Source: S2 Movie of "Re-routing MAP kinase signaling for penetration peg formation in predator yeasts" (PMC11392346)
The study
The authors mix the predator yeast Saccharomycopsis schoenii with baker's yeast, Saccharomyces cerevisiae, as prey, and film them live. Starved S. schoenii can attack other fungal cells using a specialised structure called a penetration peg. The study also examines genes that may control this behaviour.

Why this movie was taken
It is part of the basic description of predator-prey contacts. S. schoenii cells are elongated, S. cerevisiae cells ovoid. The predator is most likely wild type (not stated in the caption). Histone H4-GFP marks nuclei, apparently in both species; the authors use nuclear GFP in prey as a sign that the cell is alive. Calcofluor white (CW) in the medium binds chitin in cell walls. Left panel: brightfield (DIC) plus GFP. Right panel: CW plus GFP, same field. Both are greyscale, so GFP and CW are not separated by colour. Cells are on a solid minimal medium. Clock in minutes, 0' to 424', about 4 min per frame. Scale bar unlabelled in the frames (5 µm in the paper's related figures).

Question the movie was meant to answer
Where on a predator cell, if anywhere, does a penetration peg form?

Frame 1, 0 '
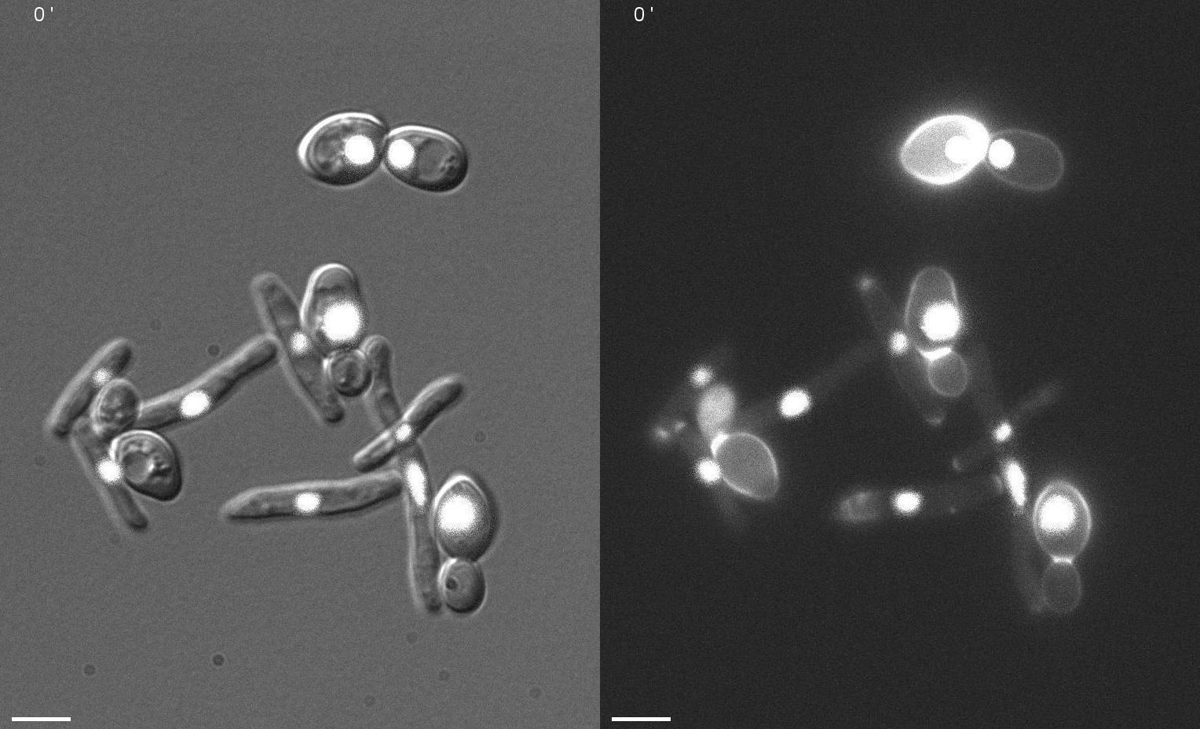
Two yeasts share a starvation-like surface: *S. schoenii*, the elongated predator, and *S. cerevisiae*, the ovoid prey. An attacking predator must breach two walls, its own and the prey's. It does so with a penetration peg, a narrow, locally built outgrowth that requires focused wall remodelling. Calcofluor should reveal that remodelling if it involves chitin, as earlier work on this predator found at peg bases (PMC6175896), and H4-GFP reports whether each prey nucleus survives. The experiment asks whether pegs arise at predator poles, where earlier growth and division occurred, or anywhere that touches prey.

At time zero, the predators each carry one compact nucleus and bind little Calcofluor along their sides, with faint spots at some poles that are probably division scars. Several already lie flank-on against prey, but I see no definite peg. The prey walls stain more clearly, and chitin is concentrated at the necks of two budded cells whose nuclei remain in the mother, so those buds have not received one. The isolated prey pair has two nuclei and no predator contact, making it a useful internal comparison. In the cluster at the far left, neither prey cell shows a discrete nucleus. The smaller is granular and diffusely filled with signal, so it may already be dead. The larger still has a clear, well-outlined vacuole, so it may be alive without the reporter.

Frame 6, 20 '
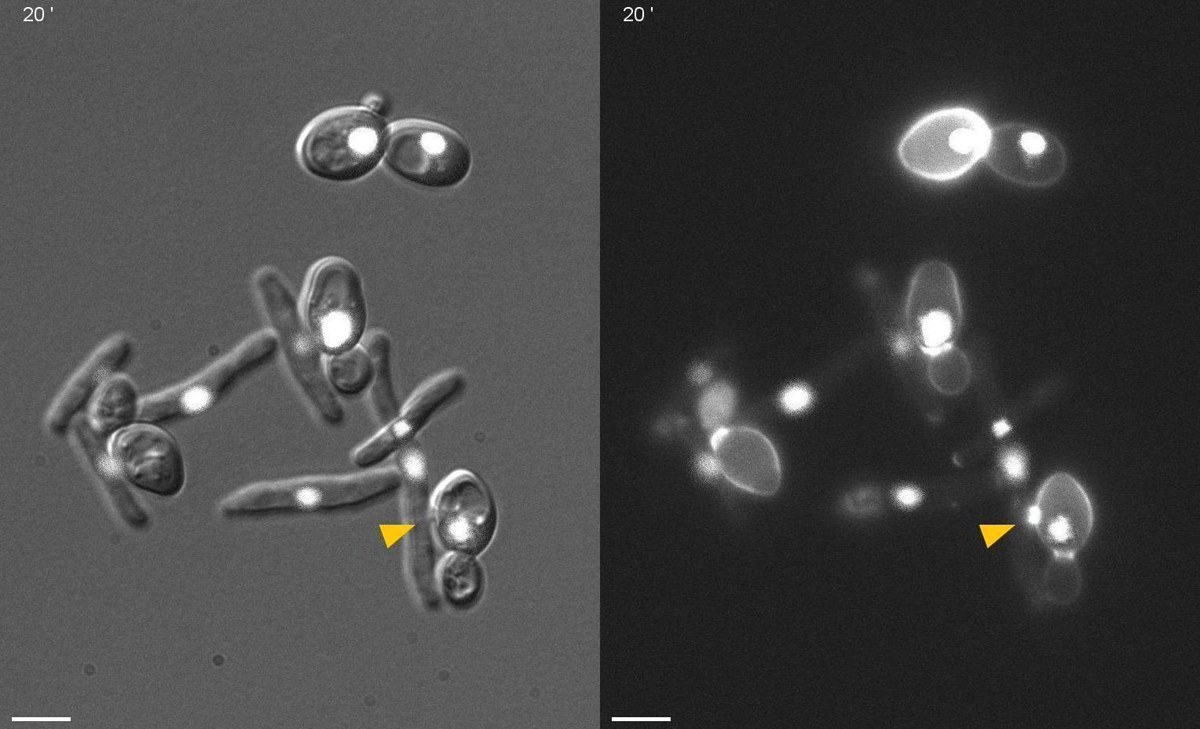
The predator beside the lower budded prey is attacking from its flank. A chitin-rich spot appears at their shared wall by 4' and brightens over the following minutes, well away from the predator's visible pole. It probably marks the peg, though Calcofluor cannot distinguish predator peg wall from prey chitin laid down in defence. The predator's nucleus tapers toward this site through 16', perhaps drawn by cytoskeleton polarised there. By 20' it looks rounder but also blurred, so focus may contribute.

The prey nucleus moves to the bud neck by 4', but the central budded prey does the same, so this may be ordinary preparation for mitosis. What sets the attacked cell apart comes next: by 12' its H4-GFP is dim and granular and its cytoplasm is disorganised, while its wall stays sharp. Chromatin is probably failing soon after breach, although entry itself is not visible. The uncontacted pair keeps bright nuclei, and one cell starts a bud from about 8', so conditions alone do not explain the damage.

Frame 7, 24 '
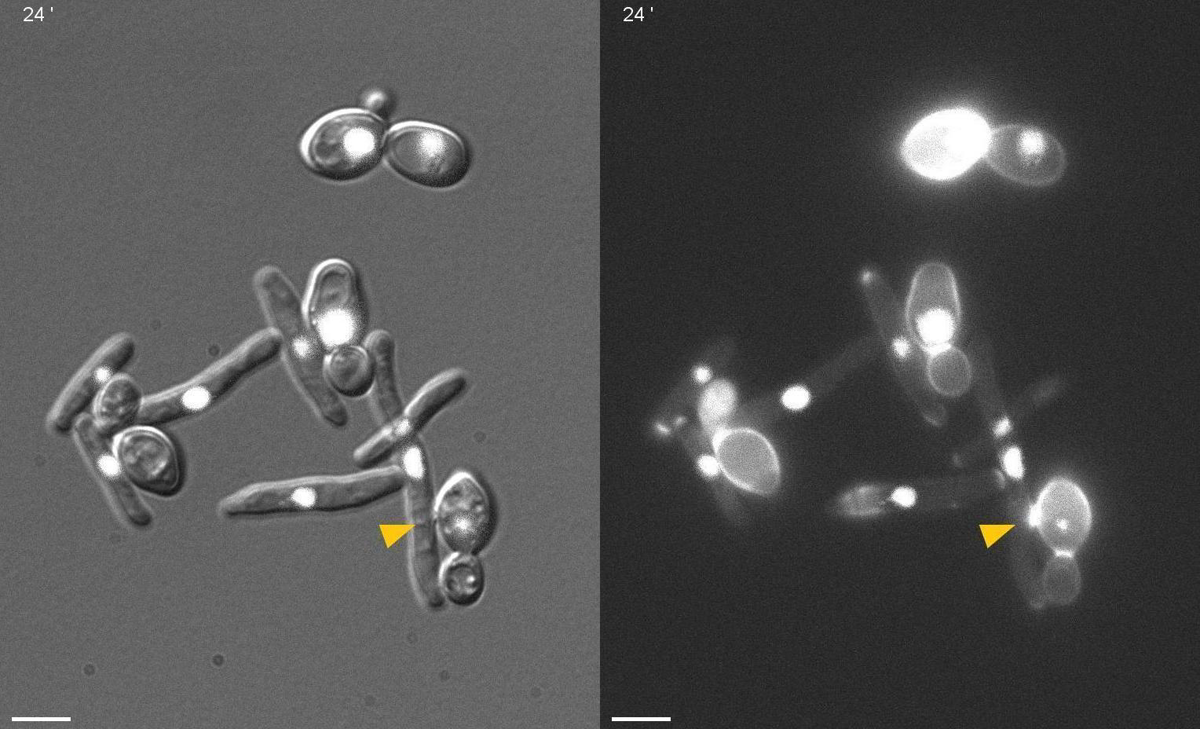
The attacked prey is probably losing its nuclear organisation. At 20' its H4-GFP still formed a granular mass near the bud neck, but by 24' only a small spot remains within a diffuse glow. Histone H4 is normally held tightly on DNA, so this fits chromatin breaking down or histones leaking out as the nucleus fails. The predators are in slightly sharper focus, but the central budded prey keeps a large, bright nucleus in the same plane, so focus cannot account for the loss. The prey's wall stays continuous, consistent with a local breach rather than wholesale lysis.

The predator keeps its compact nucleus beside the attack site, and the chitin-rich spot stays on its flank, so the attack still maps to the side of the cell rather than a pole. The isolated prey cell that is budding seems to glow throughout with Calcofluor, but the whole image is about a third brighter in this frame and the cell brightens in proportion. Its compact nucleus and persisting bud show that it is alive, so the glow says nothing about its health.

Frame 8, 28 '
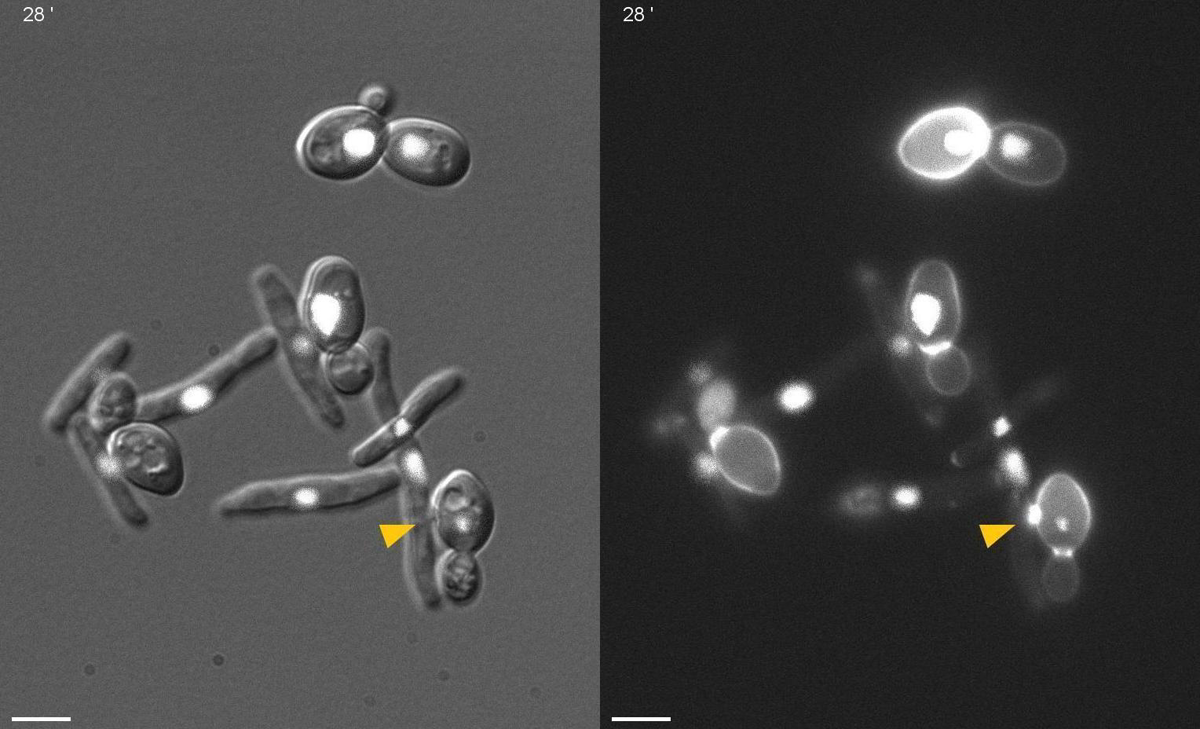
The attacked prey has not recovered its nucleus. H4-GFP is still only a small spot in a diffuse glow, although the image brightness and focus have changed since 24', so the loss is real. Chromatin has probably broken down or released its histones. The bud's contents are now coarsely granular and its outline is starting to tighten, an early sign that turgor is falling there too. The chitin-rich spot remains compact on the prey wall facing the predator's flank, and brightfield now shows a break in the prey's wall line at the same place, as expected of a focused breach.

The central budded prey also touches a predator's side, yet shows no comparable spot there. Its large nucleus tapers toward the chitin-ringed bud neck, probably under pull from cytoplasmic microtubules, so contact alone has not yet caused damage. In the far-left cluster, neither prey shows a discrete nucleus even in this plane. The larger keeps a clear vacuole, so a missing nuclear signal alone is weak evidence of death there, whereas the smaller stays granular and unchanging.

The isolated prey's apparent whole-cell glow at 24' has gone with the overall image brightness, and its heavily stained wall and intact nucleus are distinct.

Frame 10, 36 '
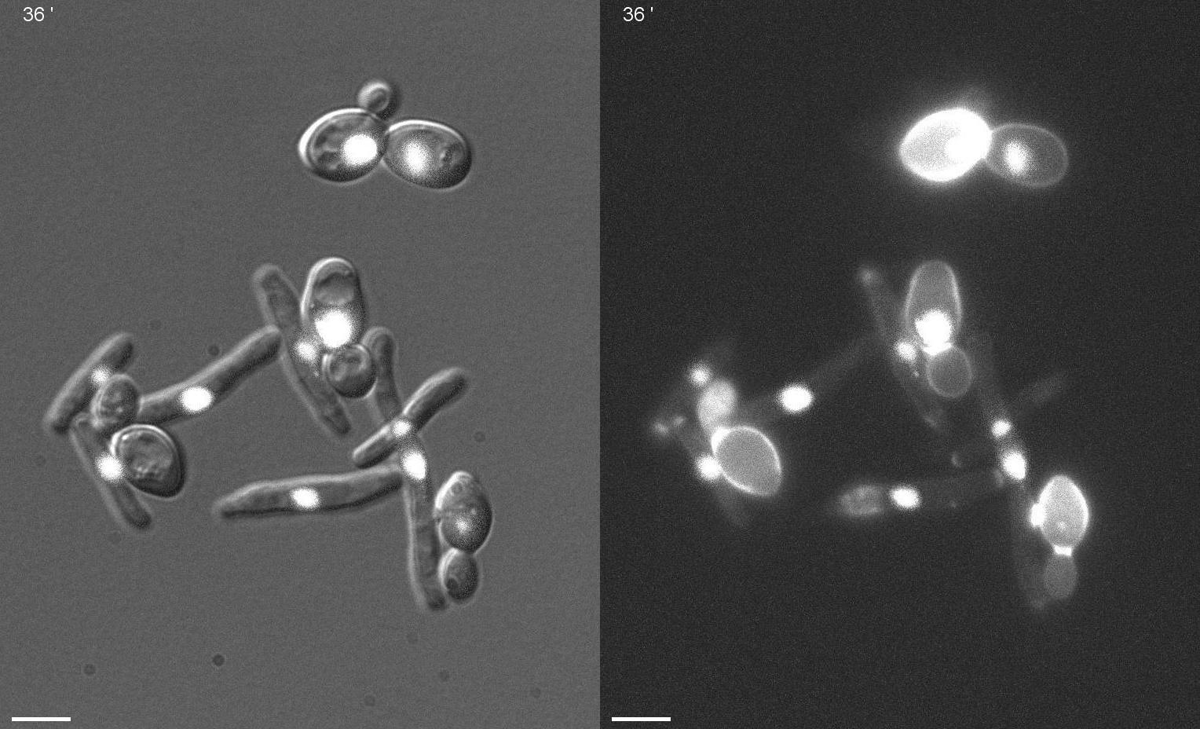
The attacked prey loses its turgor and probably its membrane barrier, together with its last organised chromatin. Between 20' and 36' its bud narrows by about 15% and its body shrinks slightly, while the uncontacted prey and the central prey do not. Its small H4-GFP spot fades, and signal fills the cell and then its bud. The GFP-only view shows no matching rise, so the fill is mainly Calcofluor. The fill roughly doubles relative to the central prey's interior only partly because the image brightens, so dye is probably entering through a failing plasma membrane. In *Candida auris* attacked by this predator, prey likewise take up dye and collapse within minutes of peg formation (PMC6175896). The bud's contents turn from granular to smoother and it shrinks with its mother, so damage extends through the still-open neck. The chitin-rich spot stays fixed on the predator's flank.

The central budded prey behaves as a living cell: its nucleus advances over both frames until it abuts the chitin ring at the bud neck. In budding yeast, microtubules and dynein position the nucleus there before anaphase. No H4-GFP has crossed into the bud, and the predator touching this cell still shows no spot at the contact.

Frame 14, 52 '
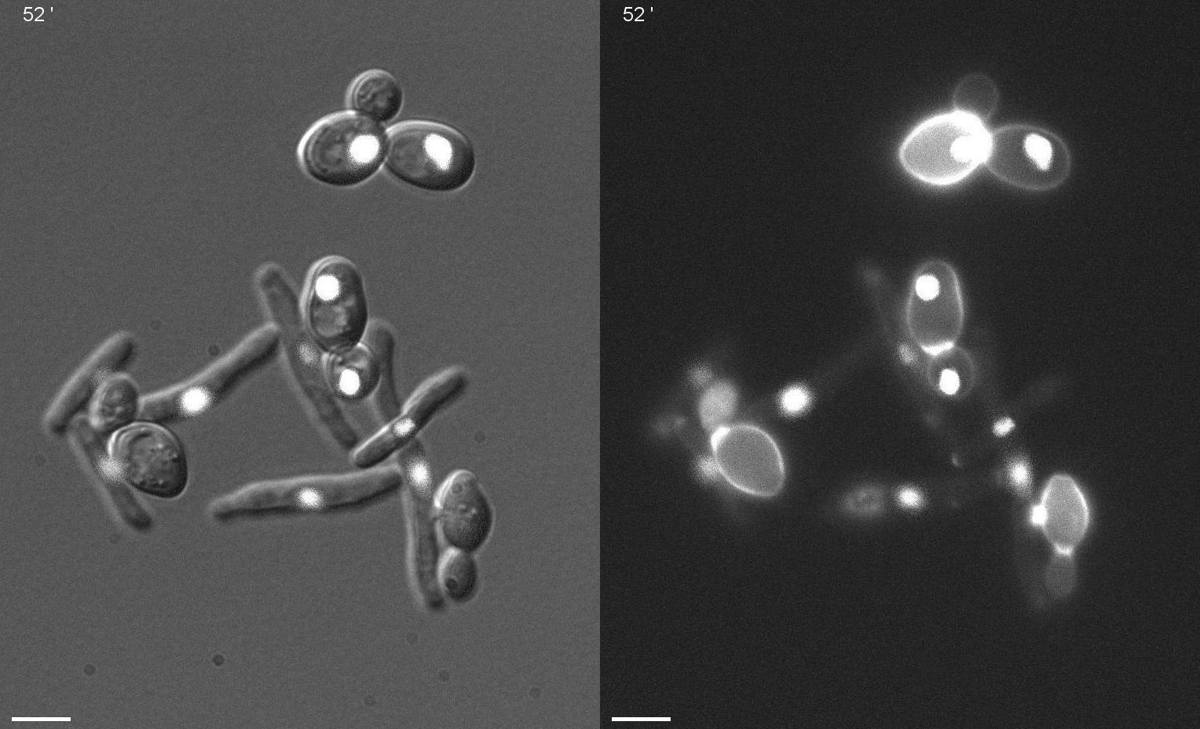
The central budded prey completes nuclear division despite touching a predator. Its chromatin stretches along the mother-bud axis at 40'. By 44' one mass sits deep in the mother while the other passes through the neck, with a faint strand between them. Two separate nuclei are present by 48'. This speed fits spindle elongation in anaphase, confirming that the earlier move to the neck was preparation for mitosis. Chitin at the neck already looked like a bright bar before anaphase, because the ring is seen edge-on, so Calcofluor does not show here when the septum closes.

The attacked prey's nucleus had also moved to its neck, but it never divides, and its remaining H4-GFP spot is gone by 44'. The attack therefore probably killed it before anaphase. Its body and bud stay at their reduced size, and the chitin-rich spot remains on the predator's flank. That predator's nucleus briefly stretches toward the attack site at 40', perhaps through cytoskeletal pull, then rounds again. The isolated prey's bud enlarges clearly, so the medium still supports growth of prey.

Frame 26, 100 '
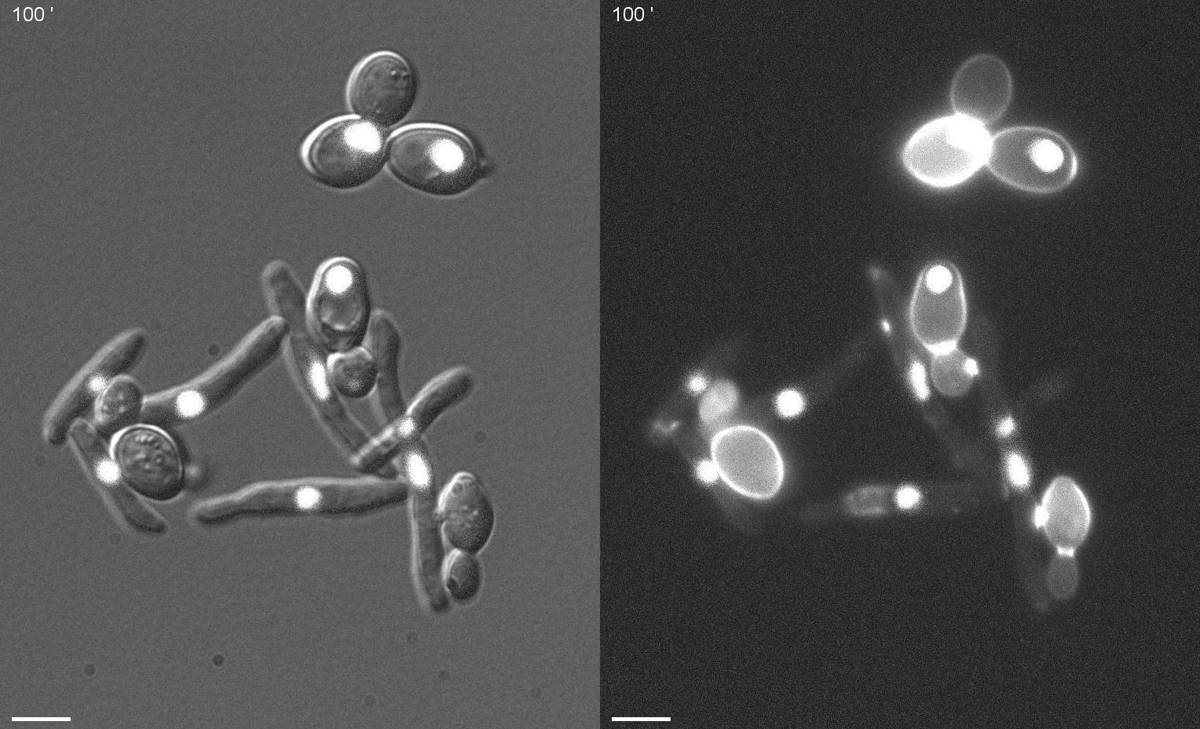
A second prey dies by a predator's flank: the newly divided daughter of the central prey. At 68' the daughter has a compact nucleus and no distinct chitin-rich spot. A faint spot at 72' is clear by 76' on the wall facing the predator, several micrometres below that predator's rounded pole, while the nucleus is still bright. By 80' the nucleus has shrunk, by 84' H4-GFP is a speck in a diffuse glow and the cytoplasm is disorganised, and by 92' the nucleus is gone. The first attack had a similar delay of about 8 minutes from spot to nuclear failure, so the spot probably marks the peg or the prey's response to it.

The mother keeps a compact nucleus behind the chitin-rich division site. Cytokinesis had probably separated the cytoplasms, confining the damage. The daughter looks smaller by 100', perhaps from lost turgor.

A chitin-rich spot also appears between two predators at 96' to 100', where one predator's pole presses on another's flank beside the central mother. That predator keeps its nucleus, so a spot does not always mean death.

The isolated prey's neighbour gains a chitin-rich patch and a small outgrowth, probably a new bud. The larger far-left prey also pushes out a small protrusion, so it may be alive.

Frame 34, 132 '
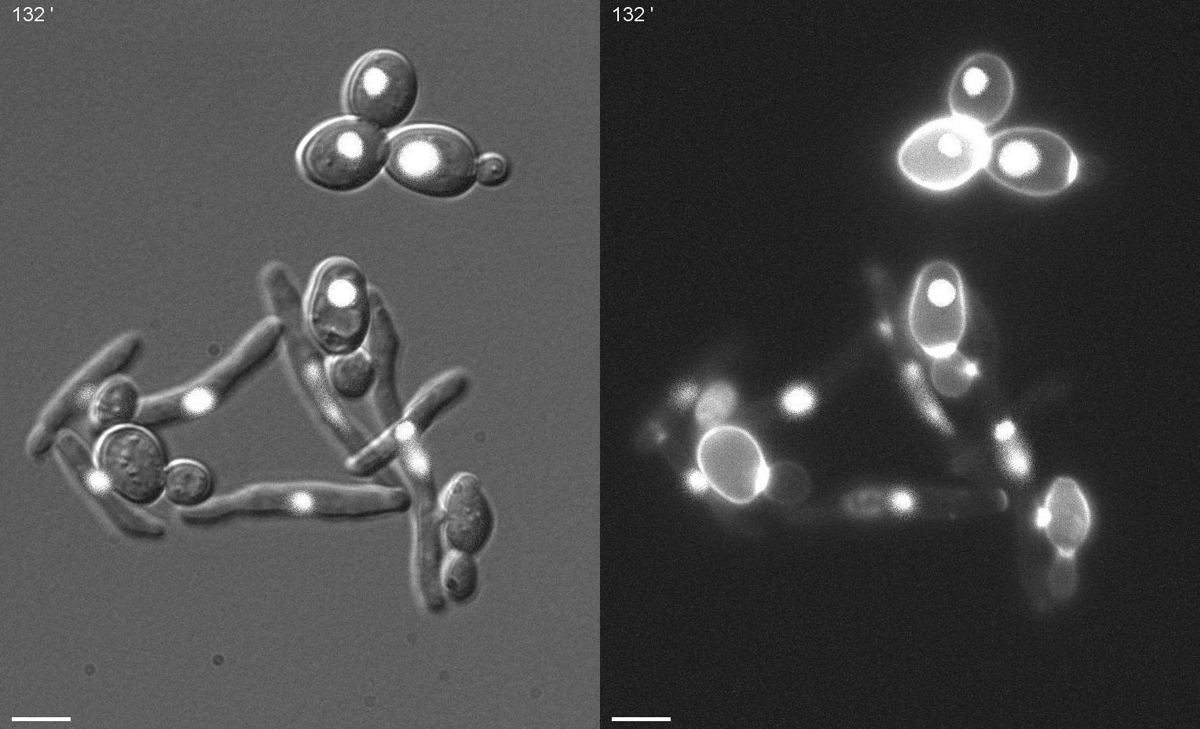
The larger prey in the far-left cluster is alive: the protrusion it made by 100' grows into a bud by 132', with chitin concentrated at the neck. It still shows no discrete H4-GFP nucleus, so it may not express the reporter, and missing GFP alone cannot prove death here. The two recorded kills stand because those cells lost a nuclear signal that had been bright. Predators lie against this budding cell, so contact has not stopped its growth.

The isolated mother divides its nucleus. Chromatin enters the neck by 120', a second mass is in the bud by 128', and both nuclei are compact by 132'. Its bud appeared near 8', so growth is slow, probably because of the minimal medium. Its neighbour's outgrowth is now clearly a bud.

Both killed prey keep their chitin-rich spots, with no nuclear recovery. The predator left of the central mother stretches its nucleus along its axis, but the chromatin has not separated, so mitosis is uncertain. The chitin-rich spot on its flank, where another predator's pole abuts it, strengthens without visible harm. Predators may therefore probe each other, or wall may simply thicken where they press together.

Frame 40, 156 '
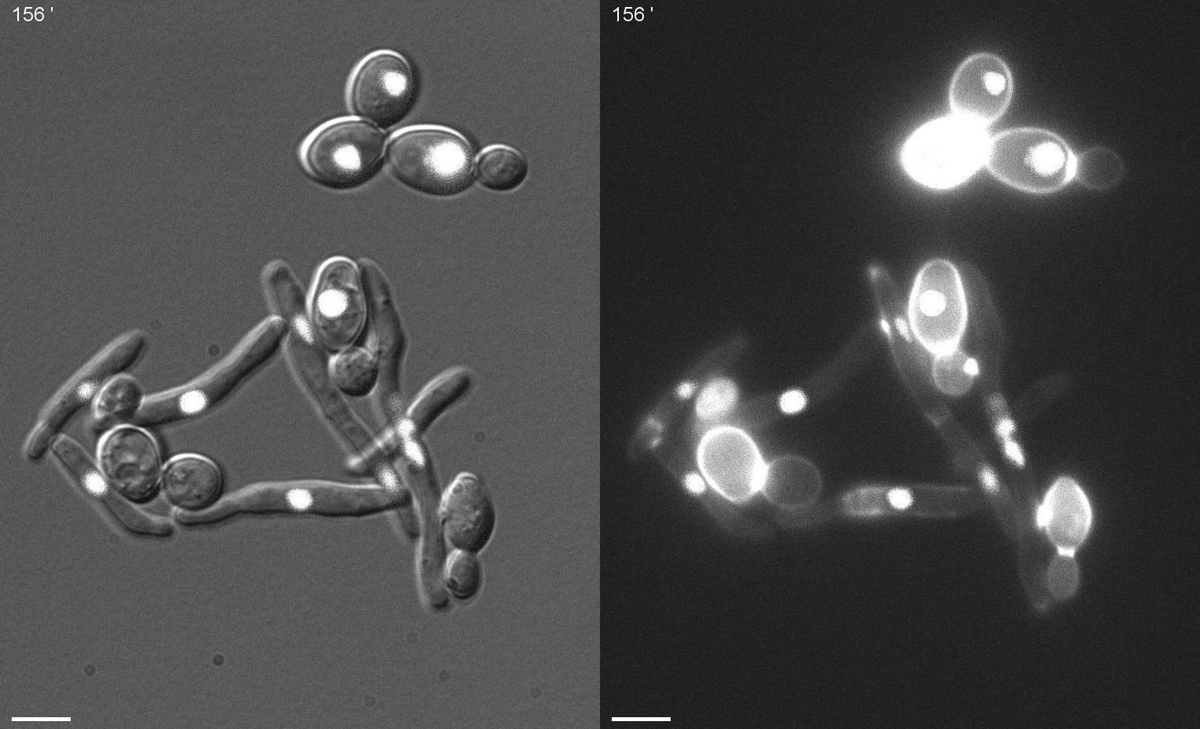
The predator left of the central prey mother completes nuclear division, settling the mitosis I left uncertain. Its chromatin stays stretched until 144', splits into two masses by 148', and these then move far apart along the cell by 156', probably carried by the spindle and then by cytoplasmic microtubules. One nucleus settles beside the central mother's flank, the other in the far half of the cell. A faint Calcofluor line between them may be a new septum. This predator can still proliferate on minimal medium, though it made neither recorded kill, so I cannot say that prey nutrients fuelled the division.

Despite the nearby nucleus, no chitin-rich spot appears at that flank, and the central mother keeps its compact nucleus. The older spots stay on the two killed prey.

Living prey keep growing. The far-left bud enlarges despite predator contact, and in the newest isolated budding cell the nucleus moves to the neck by 156', as the central prey's did before anaphase.

